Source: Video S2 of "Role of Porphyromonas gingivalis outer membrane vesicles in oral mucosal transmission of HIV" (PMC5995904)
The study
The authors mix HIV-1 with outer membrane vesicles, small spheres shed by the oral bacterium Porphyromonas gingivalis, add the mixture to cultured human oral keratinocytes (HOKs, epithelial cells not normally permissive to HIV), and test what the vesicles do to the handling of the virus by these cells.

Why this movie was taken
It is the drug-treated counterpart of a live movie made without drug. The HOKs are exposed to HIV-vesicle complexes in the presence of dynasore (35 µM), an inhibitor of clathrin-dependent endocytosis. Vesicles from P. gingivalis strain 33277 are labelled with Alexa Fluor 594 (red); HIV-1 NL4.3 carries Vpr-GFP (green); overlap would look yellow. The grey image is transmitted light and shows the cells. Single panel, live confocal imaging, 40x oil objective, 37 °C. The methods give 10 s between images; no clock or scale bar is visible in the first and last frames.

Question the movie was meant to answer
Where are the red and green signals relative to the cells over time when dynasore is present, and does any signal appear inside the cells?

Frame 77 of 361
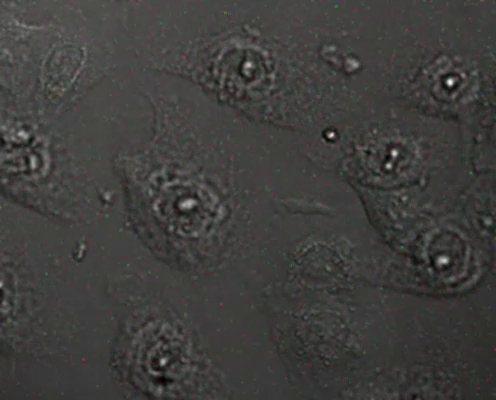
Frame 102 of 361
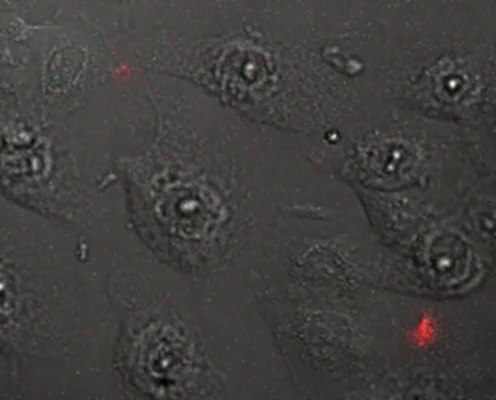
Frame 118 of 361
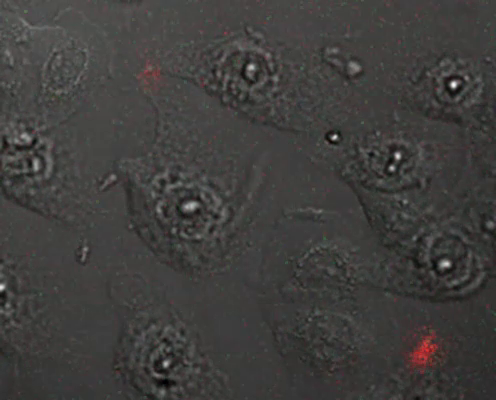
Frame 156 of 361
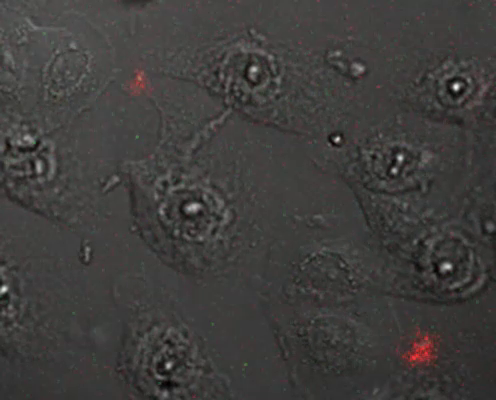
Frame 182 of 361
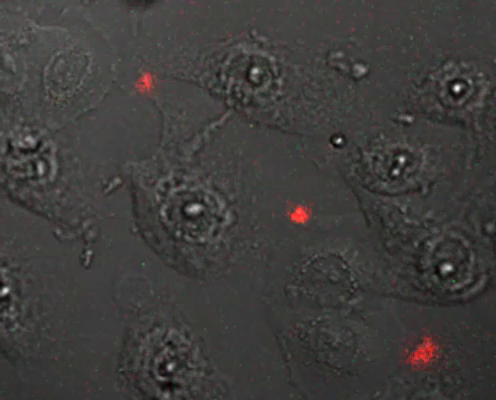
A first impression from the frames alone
A curved ridge sweeps sideways around the central cell and ends as a wavy bridge to its neighbour while the nearby spindle-shaped fold breaks up. Seen: a curved ridge appears beyond the organelle-rich region (114), moves inward and sideways (118, 124) and by 134-145 is a wavy strand reaching the upper cell. It is still there, thinner or beaded, at 361. The spindle-shaped fold in the adjacent gap, visible from about 48-62, fragments over the same interval (118-134). Inference: the two may be one event, with a far lamella edge detaching at the spindle, recoiling and rolling up against the neighbour. A laterally travelling dorsal ruffle is another possibility. So is a loose membrane or matrix strand that drifted in and snagged, since a similar wavy strand later appears near the left cell. The notes did not link the two structures causally.

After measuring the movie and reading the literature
Drifting strand lands between two cells
The curved ridge that sweeps past the central oral epithelial cell and becomes a wavy bridge to its neighbour is a loose strand that drifted in from the lower right edge of the view, passed across another cell and came to rest, not a retracting cell edge.

A curved line does cross the field beside the central keratinocyte and end as a wavy strand between it and its upper neighbour. This is one event in one movie. Its height, its composition and whether it sticks to the cells cannot be tested, since there is no z-stack and no membrane label.

The deciding test was to look before frame 112. With heavier smoothing the line is already present at 104 near the lower right edge of the view. It crosses the pale pair at 105-109, reaches the spindle at 110-112 and then passes the central cell. An automatic tracker follows the path from (461,347) at 103 to (190,153) at 150. A ruffle or detached edge of the central cell could not begin there. My first draft said no approach was visible; that was a masking error.

Once beside the central cell it keeps a length of about 75-110 pixels, slows from 9.8 to 0.4 pixels per frame, becomes crisper and remains to the end. The path it leaves is almost unchanged, and the organelle ring moves no more than control cells by more than about 0.15 pixel.

The spindle is not its source. Its contrast holds through the sweep and falls mainly at 156-190. Slight beading by about 132 follows the strand's passage, so a mechanical nudge is not excluded, but the strand was moving before it met the spindle.

Other loose objects behave alike. Besides the ridge, at most 8 other automatic transmitted-light tracks were found, and 8 of 8 go up or up-left. A rod, a bead and a second wispy strand also arrive and come to rest. Red clumps are a weaker match: 3 of 5 tracks agree, and one moves down and left while the ridge is moving up-left. So a single uniform flow is not shown, and what drives the drift is inferred.

The no-drug movie has ridges at cell edges that stay attached. I saw no landing strand in sampled frames, which is not a tested absence, so no drug effect is claimed.

The paper uses this movie only to say that complexes stay out of the cytoplasm with dynasore; Figs 2, 3 and 6 do not show the strand. The nearest paper opened, a dynasore review, concerns ruffling and only lowers the ruffle rival. The finding is ordinary: an apparent bridge between cells that is debris which drifted in.

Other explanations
1. Ruffle of the central cell moving sideways, about 1%. For: curved; attached ridges at cell edges occur in the no-drug movie. Against: origin near the lower right edge of the view, passage across other cells, then rest for over 200 frames.
2. First reader's model, lamella edge detaching at the spindle and recoiling, about 1%. For: the strand passes the spindle at 110-114, and slight beading of the spindle follows at about 132. Against: the strand was already moving at 104, before it met the spindle; main spindle loss is at 156-190.
3. Strand shed from the spindle or pale pair, about 1%. Against: it is seen to the right of and below them at 104-106. Shedding from a cell outside the view is not a rival but a possible source.
4. Chance contact of the strand tugged the spindle and led to its later breakup, about 2% as an addition to the best explanation; timing alone cannot exclude it.
5. Imaging artefact (drift, focus, compression), under 1%: three cells stay within 0.4 px while the line travels.

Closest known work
Nearest opened: PMC4396812 (passages), a review saying dynasore inhibits ruffling and destabilises F-actin independently of dynamin. Same drug; it bears on the ruffle rival, and its passages describe no drifting strands. 
PMC7198712 (passages): purified gingipains round up and detach gingival keratinocytes. A possible debris source, untested here. 
PMC8042924 (passages): Rac1-driven sheet-like dorsal ruffles, membrane-attached; differs in origin and fate. 
PMC5481797 (title and opening only): circular dorsal ruffles as actin fronts. 
Two searches for drifting strands or false bridges returned nothing relevant, which does not show none exists. What is left as new: nothing biological; only that this apparent bridge arrived from elsewhere.

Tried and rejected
Simple threshold tracking jumped between fragments; replaced by an oriented filter, whose mask hid frames 104-111. My first draft's statement that no approach was visible was wrong and is withdrawn. A uniform flow shown by red clumps is withdrawn: only 3 of 5 automatic tracks agree. The 'gap' texture box included the bead and is unused. Red label on the strand: 2.85 against 1.36 and 1.08 in flanks at 150-170, but already 2.2 against 1.62 and 0.91 before arrival; no labelling claim. Floater search in the no-drug movie was dominated by blebs.

